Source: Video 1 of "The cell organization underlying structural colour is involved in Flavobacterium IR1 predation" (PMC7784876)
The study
The authors examine how Flavobacterium IR1, a bacterium whose colonies show structural colour from ordered cell packing, interacts on agar surfaces with other bacteria from the same brackish-water site, mainly Enterobacter cloacae B12, isolated from a brown seaweed.

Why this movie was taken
To see individual cells of the two species together at low cell density. B12 expresses GFP from a plasmid (green). IR1 is unlabelled and is seen only in the grey transmitted-light image, so green marks B12 and not IR1. It is a single panel, confocal fluorescence merged with transmitted light. The paper's general method is to invert a piece of agar onto an imaging chamber and use a 100× oil objective; the exact medium and time after contact are not stated for this movie. The printed clock runs from 0 to 119 s over 120 frames, about 1 s per frame. Scale bar 20 µm.

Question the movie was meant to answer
How do individual cells of each species behave, in position, shape and fluorescence, when the two are close together over about 2 min?

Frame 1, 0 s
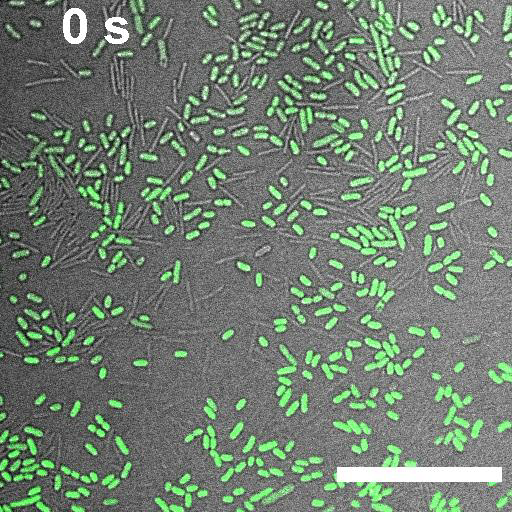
Two rod-shaped bacteria share a thin film of liquid on agar. Enterobacter cloacae B12 makes cytoplasmic GFP from a plasmid, so a bright, short, plump rod about 1.5 to 2 µm long is a B12 cell with its envelope intact enough to retain the protein. Flavobacterium IR1, unlabelled, appears as slender rods several times longer than they are wide. In related flavobacteria, cells glide without flagella: a proton-driven motor carries adhesins such as SprB along the cell surface, pulling the cell over its substrate. Side-by-side alignment of gliding cells probably underlies IR1's ordered, coloured colonies.

The movie asks whether close contact moves, deforms or dims individual B12 cells; a sudden GFP loss would suggest envelope rupture.

At the start the populations already intermingle. IR1 forms loose, parallel rafts threaded among B12 cells, mostly in the upper half and at the left, while B12 dominates elsewhere in small groups, some paired end to end as if recently divided. Most B12 cells are evenly bright and rod-shaped, but a few are faint and mottled, including one standing apart from visible IR1. They might be leaking or dead, or simply express little GFP or have lost the plasmid; one frame cannot distinguish these, nor show who is moving.

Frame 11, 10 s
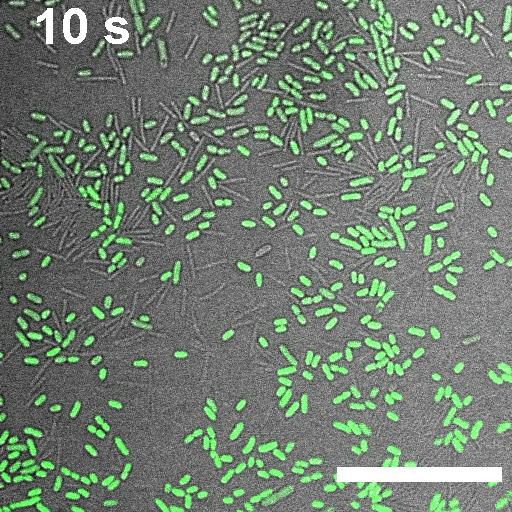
IR1 is the moving partner. Over 10 s its slender cells redistribute through the B12 groups: the parallel raft at the upper left thins out, and new IR1 rods appear in the gap above the lower-left B12 group, where none were distinct before. Nearby B12 cells keep their positions, orientations and groupings, moving as a population by less than 0.05 µm. Liquid flow should carry loose B12 cells too, so active IR1 gliding is the better explanation, with B12 probably held by surface contact or capillary forces in a thin film. B12 may have flagella, but no swimming shows here.

IR1 passes among B12 cells without visibly pushing them out of formation, so motility by itself is not clearing B12 on this timescale. B12 cells keep their rod shape and GFP, with no clear new loss. The mottled cells, including the isolated one, stay faint, so their state predates the movie and argues against a rapid leak in progress.

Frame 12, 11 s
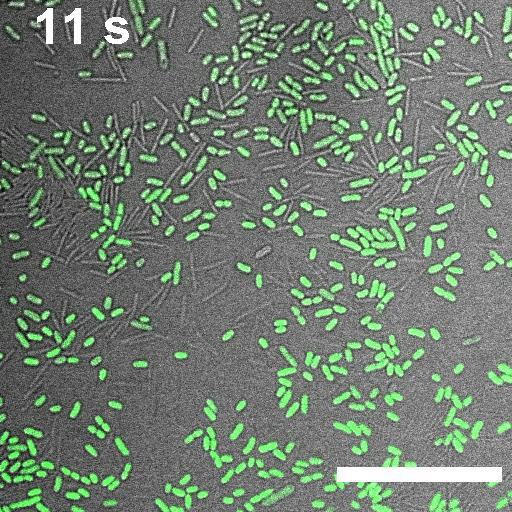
IR1 keeps gliding while B12 stays put, and a one-second interval lets single IR1 cells be followed. To the upper right, an IR1 rod near the B12 groups advances along its own long axis by about 1 µm. Another, in the centre of the field, slides a similar distance away from the main B12 clusters. That matches the 1 to 2 µm/s reported for gliding in *Flavobacterium johnsoniae*. Neighbouring IR1 rods move in different directions or barely at all, which supports cell-driven motion over liquid flow.

Several IR1 cells fan out around B12 clusters, with one end converging close to them. Some may be pivoting on a held pole or pausing there, but one second cannot show attachment or attraction.

B12 cells hold their arrangement, shape and GFP even where IR1 lies alongside. A plump, almost GFP-free rod near the centre also stays still, so it is probably a dark B12 cell rather than IR1.

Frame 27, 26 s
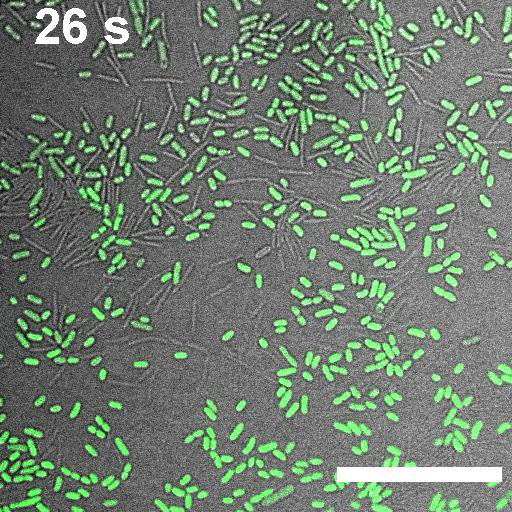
IR1 keeps reorganising around a nearly fixed B12 scaffold, and its cells now gather and disperse locally rather than moving as one front. In the centre, a loose fan of IR1 builds just below a few B12 cells where few rods lay at 11 s, while other rods come and go in the gaps among the B12 groups to its right. Next to the lower-left B12 cluster, slender cells lie almost end to end along a gentle curve, as if following one another; shared slime or channels in the liquid film could guide them, but neither is visible.

Most B12 neighbours hold their positions and headings even where IR1 has passed, so IR1 is probably threading between them with little net push. Their rod shape and GFP also persist. A B12 cell with a GFP-poor band, in a group IR1 moves past, already had it at 11 s, and the isolated faint cell is unchanged. Fifteen seconds of traffic therefore brings no clear new rupture, though slower damage remains possible.

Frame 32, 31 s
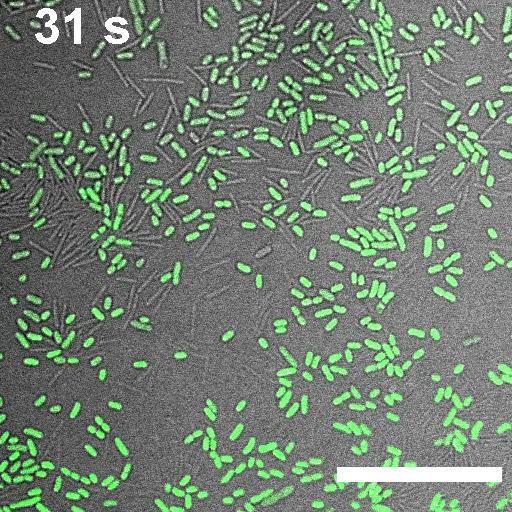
IR1 cells now cross a B12 group as a loose pack instead of staying in contact with it. The central fan, which lay just below a few B12 cells at 26 s, slides up among them and emerges on the far side by about 29–30 s, then starts to spread apart. The pack moves roughly 7 µm in 5 s, a gliding speed like that measured earlier. Its convergence on B12 was therefore transient, which weakens pole-anchoring there. A neighbouring fan to its right stays near the same B12 cells throughout, so some IR1 may be pausing or held. The end-to-end line beside the lower-left cluster has largely gone, suggesting a passing stream.

The B12 cells that were crossed keep their places, rod shape and GFP, as does the nearby dark rod. IR1 probably squeezes through the gaps, with surface-held B12 acting as fixed obstacles. Brief contact causes no visible rupture, though slower or non-lytic damage would not show here.

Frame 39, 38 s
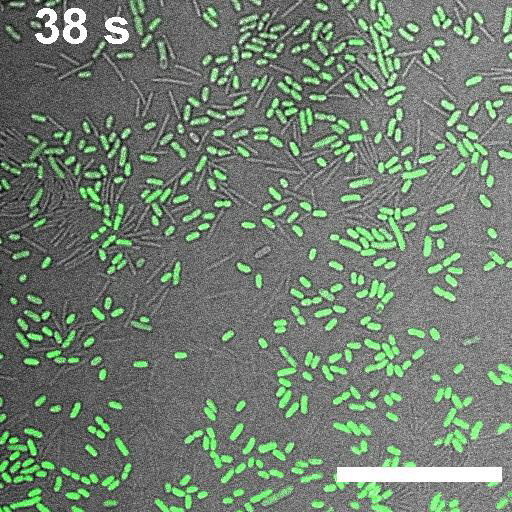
IR1 cells keep regrouping into short-lived packs, while the B12 they pass keeps its GFP. In the gaps among the B12 groups right of centre, the fan that had lingered draws into a row of about five side-by-side rods by 36–37 s, then loosens at 38 s. Its neighbours fill the next gap to the right. This favours pausing over firm attachment. Side-by-side contact between the long cells probably promotes alignment, while continued gliding and reversals break the row up.

B12 still forms a nearly fixed scaffold. A pale cell at the lower edge of the left IR1 raft looks dimmer in this one frame, but it was as bright as at 31 s until 37 s, so this is a momentary dip of roughly a fifth, within this faint cell's frame-to-frame noise. A pale cell near the bottom left has been weak since the start and does not dim. Neither therefore shows a leak in progress, and B12 cells bordering the packs keep their shape and GFP.

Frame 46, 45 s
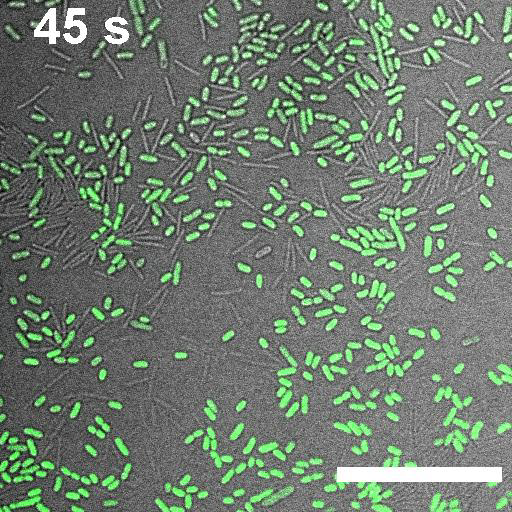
IR1 is assembling another pack, now beside the right-hand B12 cluster, showing that its cells can align locally without a lasting raft. From about 39 s, slender rods accumulate in the gap just below that cluster, and by 45 s they form a diagonal, nearly parallel array. A second group curves through the gap farther left. Gliding probably keeps bringing cells into these spaces, where contact between long neighbours, and perhaps B12 acting as a barrier, turns them parallel. Individual IR1 cells also thread through the open space among the lower-left B12 cells, so they can travel outside packs.

The bordering B12 cells keep their positions, headings and rod shape, so even a dense pack seems to exert too little net push to dislodge them. The pale B12 cells at the raft edge and near the bottom left are about as bright as at the start, so their weak signal reflects a standing difference, perhaps low expression or earlier damage, and not a leak under way.

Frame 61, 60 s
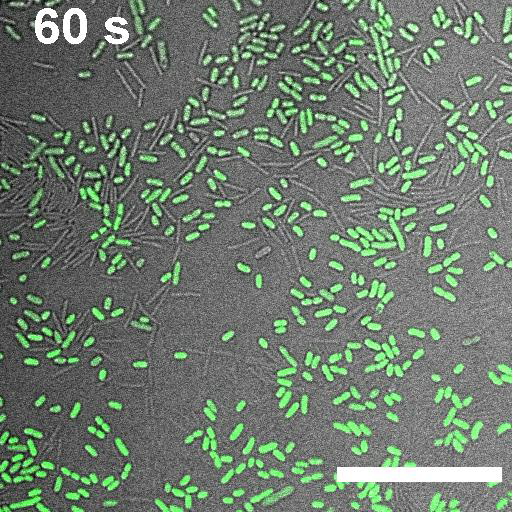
IR1 pours a new stream through the narrow passage between two B12 clusters, beside the pack already there. Rods gathered on the left of that passage converge on it by about 56 s, tilt through it at 57 s, and by 60 s spread beyond it as a shallow, gently curved sheaf of nearly parallel rods. The steep array under the right-hand B12 group persists above this sheaf, so two packs with different headings now lie side by side. The passage probably funnels the gliding cells, and side contacts then keep them parallel. In the open central lane, by contrast, single rods cross at varied angles, and by 58–60 s some briefly lie almost end to end in a kinked line.

The B12 scaffold largely holds, but within the lower-left cluster one rod shifts by about half a micrometre and turns by roughly 15°, mostly after 54 s. Local displacement is therefore possible, although no IR1 cell is clearly seen pushing it. B12 cells around both packs keep their shape and GFP.

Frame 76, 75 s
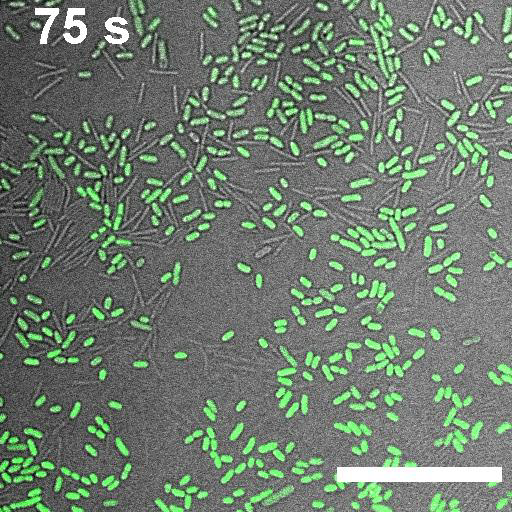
IR1 is now dispersing the curved sheaf beside the right-hand B12 cluster. Its rods slide out and lie at mixed angles by about 68-70 s, and only a few remain in the lane at 75 s. IR1 alignment here is therefore reversible, probably because gliding cells turn parallel only while crowded and separate once they take different headings. Just to the right, a fan of IR1 persists beneath a B12 group through about 72 s before loosening. Other IR1 rods regroup as steep, nearly parallel neighbours in the gap farther up. At the upper left, several single rods spread through open space with little B12, so IR1 motility does not depend on B12 contact.

B12 cells still stay put while packs form and dissolve around them. In the lower-left cluster a few shift or turn slightly, but no IR1 is clearly pushing them. B12 cells beside the dispersing sheaf keep their shape and GFP, and I see no convincing new loss, so pack contact for tens of seconds does not visibly rupture them.

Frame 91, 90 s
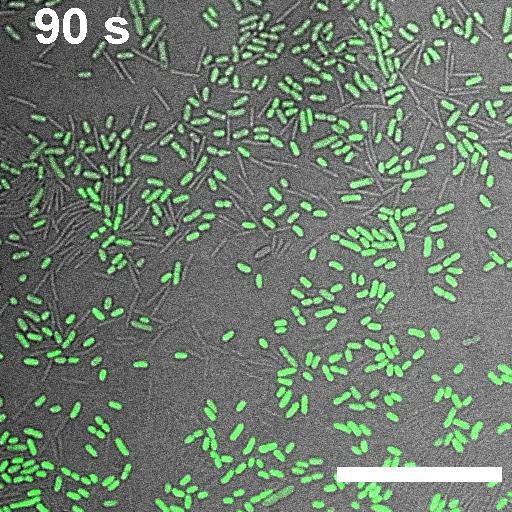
IR1 is now bending its files around B12 obstacles. In the gap above the right-hand B12 cluster, straight rods at 75 s give way by about 80 s to a narrow stream that curves down beside a B12 group and lasts until about 88 s, then partly breaks up by 90 s. Individual rods visibly arc in it, so IR1 cells are probably flexible enough to follow the available gap, with neighbours keeping them aligned. Farther right, rods cross at steep angles instead of joining a pack.

The B12 scaffold mostly holds, but in the dense lower-left cluster a few cells turn slightly as faint IR1 rods appear alongside, without a visible push. An end-to-end B12 pair in that cluster, already pinched at its middle at the start, keeps its place and stays joined, so the small turns around it do not pull the sister cells apart. B12 beside the stream stays rod-shaped and bright, with no cell clearly losing GFP.

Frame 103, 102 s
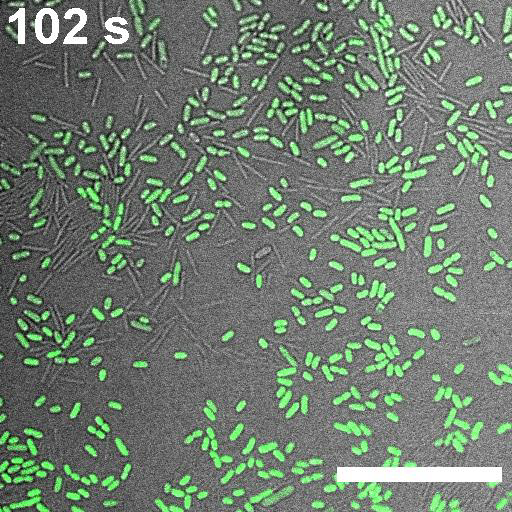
IR1 is building a new pack in the upper-right lane between two B12 groups. Rods crossing at mixed angles at 90 s give way by 92 s to several lying side by side. The array first flattens, then by 98-100 s becomes a steeper diagonal of nearly parallel rods, before its lower end splays at 102 s. Other roughly parallel rods occupy the gaps on the far side of the right-hand B12 group from 90 s onward, so IR1 is probably filtering between its cells. Crowding again aligns IR1 within seconds, while the older file nearer the centre thins out.

B12 mostly stays fixed, but in the lower-left chain the end rod swings by about 30° between 95 and 98 s, as if hinged on its neighbour, after tens of seconds without turning. Faint IR1 rods lie near its free end from 90 s through the swing and have largely gone by 102 s, so a passing glider may have levered it aside, though the contact itself is not seen. The turned cell keeps its shape and GFP, and I see no clear new loss elsewhere, which again separates displacement from rupture.

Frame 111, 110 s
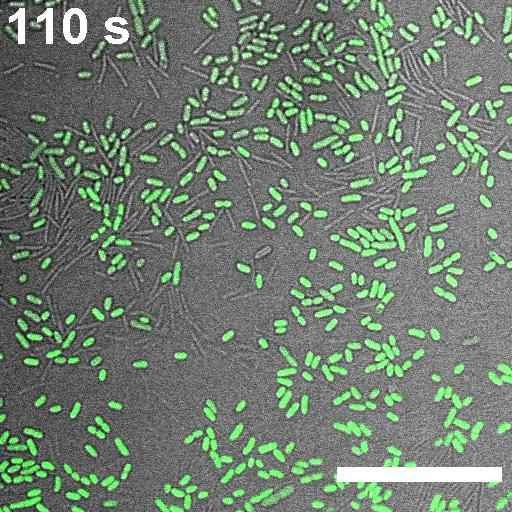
IR1 is packing into two neighbouring lanes at once, and its packs bend to fit the spaces B12 leaves. Above the right-hand B12 cluster, four or five steep rods gather side by side at 104 s, then curve down around a B12 group from about 105 s. As they flatten they join rods crossing there, and by 110 s the lane holds a dense, shallow-angled, nearly parallel array. In the upper-right lane, the splayed pack has become a curved sheaf whose rods bend together, so contact with neighbours probably steers cells as well as aligning them. Below and to the right of the left raft, scattered rods draw into a loose fan by 107-110 s: its narrow end meets an isolated B12 pair and its far ends splay through open ground, so lanes walled by B12 are not required for packs to form.

Single IR1 rods also slip between B12 cells to the right of the cluster, without visibly dislodging them. In the lower-left chain B12 shifts only slightly, so the earlier swing was a local event. B12 bordering the growing packs keeps its shape and GFP, and the isolated faint cell has not dimmed; I see no convincing rupture.

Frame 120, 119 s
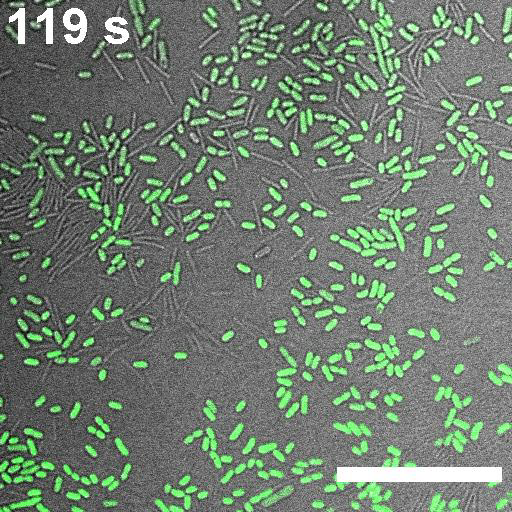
IR1 is taking apart the packs it built by 110 s. The dense array above the right-hand B12 cluster loosens from about 112 s. Its remaining rods lie at a steeper angle and converge by 114-116 s on the narrow gap between two B12 groups, leaving only a few there by 119 s. The upper-right curved sheaf holds until about 114 s, then opens into rods at mixed angles, some crossing the neighbouring B12 group. Packing probably lasts only while cells arrive faster than they glide out: the array near the cluster lasts under 10 s, while the upper-right lane stayed packed, with changing shape, for about 20 s. The larger left raft persists, perhaps because more IR1 cells crowd there.

B12 around both lanes keeps its positions, rod shape and GFP, and the isolated faint cell has not dimmed. Across these two minutes, IR1 therefore infiltrates B12 with only small local displacements and no clear lysis. No B12 cell shows a clear, lasting loss of GFP relative to its neighbours, though slower or non-lytic killing cannot be excluded.

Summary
Unlabelled IR1 is the mobile partner. Its slender cells move along their own axes through a nearly fixed scaffold of GFP-expressing B12, at about 1 to 1.5 µm/s where they could be followed (10-11 s, 26-31 s). This fits gliding, which averages 1.7 µm/s in *Flavobacterium johnsoniae*, where a proton-driven motor moves surface adhesins (PMC8986121), though no motor or adhesin is visible here. IR1 cells repeatedly pack side by side and separate: a fan crosses a B12 group at 26-31 s; a steep array forms by 45 s and outlasts a separate stream that passes between two B12 clusters at 56-60 s and disperses by 75 s; a pack holds the upper-right lane from about 92 to 114 s, and a second forms by 110 s and opens by 119 s. Crowding between long, flexible neighbours probably aligns them, while differing headings break the packs up. The left raft persists throughout, with its rods rearranging. B12 stays largely in place, probably held by surface or capillary forces, apart from small local shifts, mainly in the lower-left cluster from about 54 s.

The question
The movie answers position and shape clearly, and fluorescence well enough to exclude abrupt loss. IR1 moves, turns, bends and packs among B12 without visible deformation or bursting of B12 cells (compare 0, 45 and 119 s). B12 shows no evident swimming; the main local exceptions are a lower-left rod that shifts by about 0.8 µm and turns by about 35° between 45 and 75 s, and a chain cell that swings by about 30° at 95-98 s. B12 keeps its GFP: apart from a shared fluctuation of about 5% that recovers by 110 s, no cell shows a clear, lasting loss, and the pale cells, including the isolated one, were already faint at 0 s. Two minutes without a B12-only control or viability dye cannot exclude slower or non-lytic killing.

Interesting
1. IR1 packs dissolve within seconds to tens of seconds, but the left raft lasts. Order may need a threshold local density. I am confident of the difference and unsure of the cause. Tracking IR1 alignment across seeded densities, with B12 or inert beads as obstacles, and with a gliding mutant, would test it.

2. B12 varies in GFP from the start: a plump, almost dark rod near the centre and the faint, mottled isolated cell both persist to 119 s. This could be plasmid loss, low expression or earlier damage. I am confident of the variation, less so that the dark rod is B12. B12-only controls, a chromosomal reporter and propidium iodide would help.

3. The lower-left chain cell, which had not turned for over 90 s, pivots within about 3 s (95-98 s) while faint IR1 rods lie near its free end, and remains turned at 119 s. Gliders may lever loosely held cells, which over longer times could loosen B12 groups. The turn is clear, the cause only moderately likely. Labelled IR1 imaged faster, compared with non-gliding mutants, would show whether contact drives it.

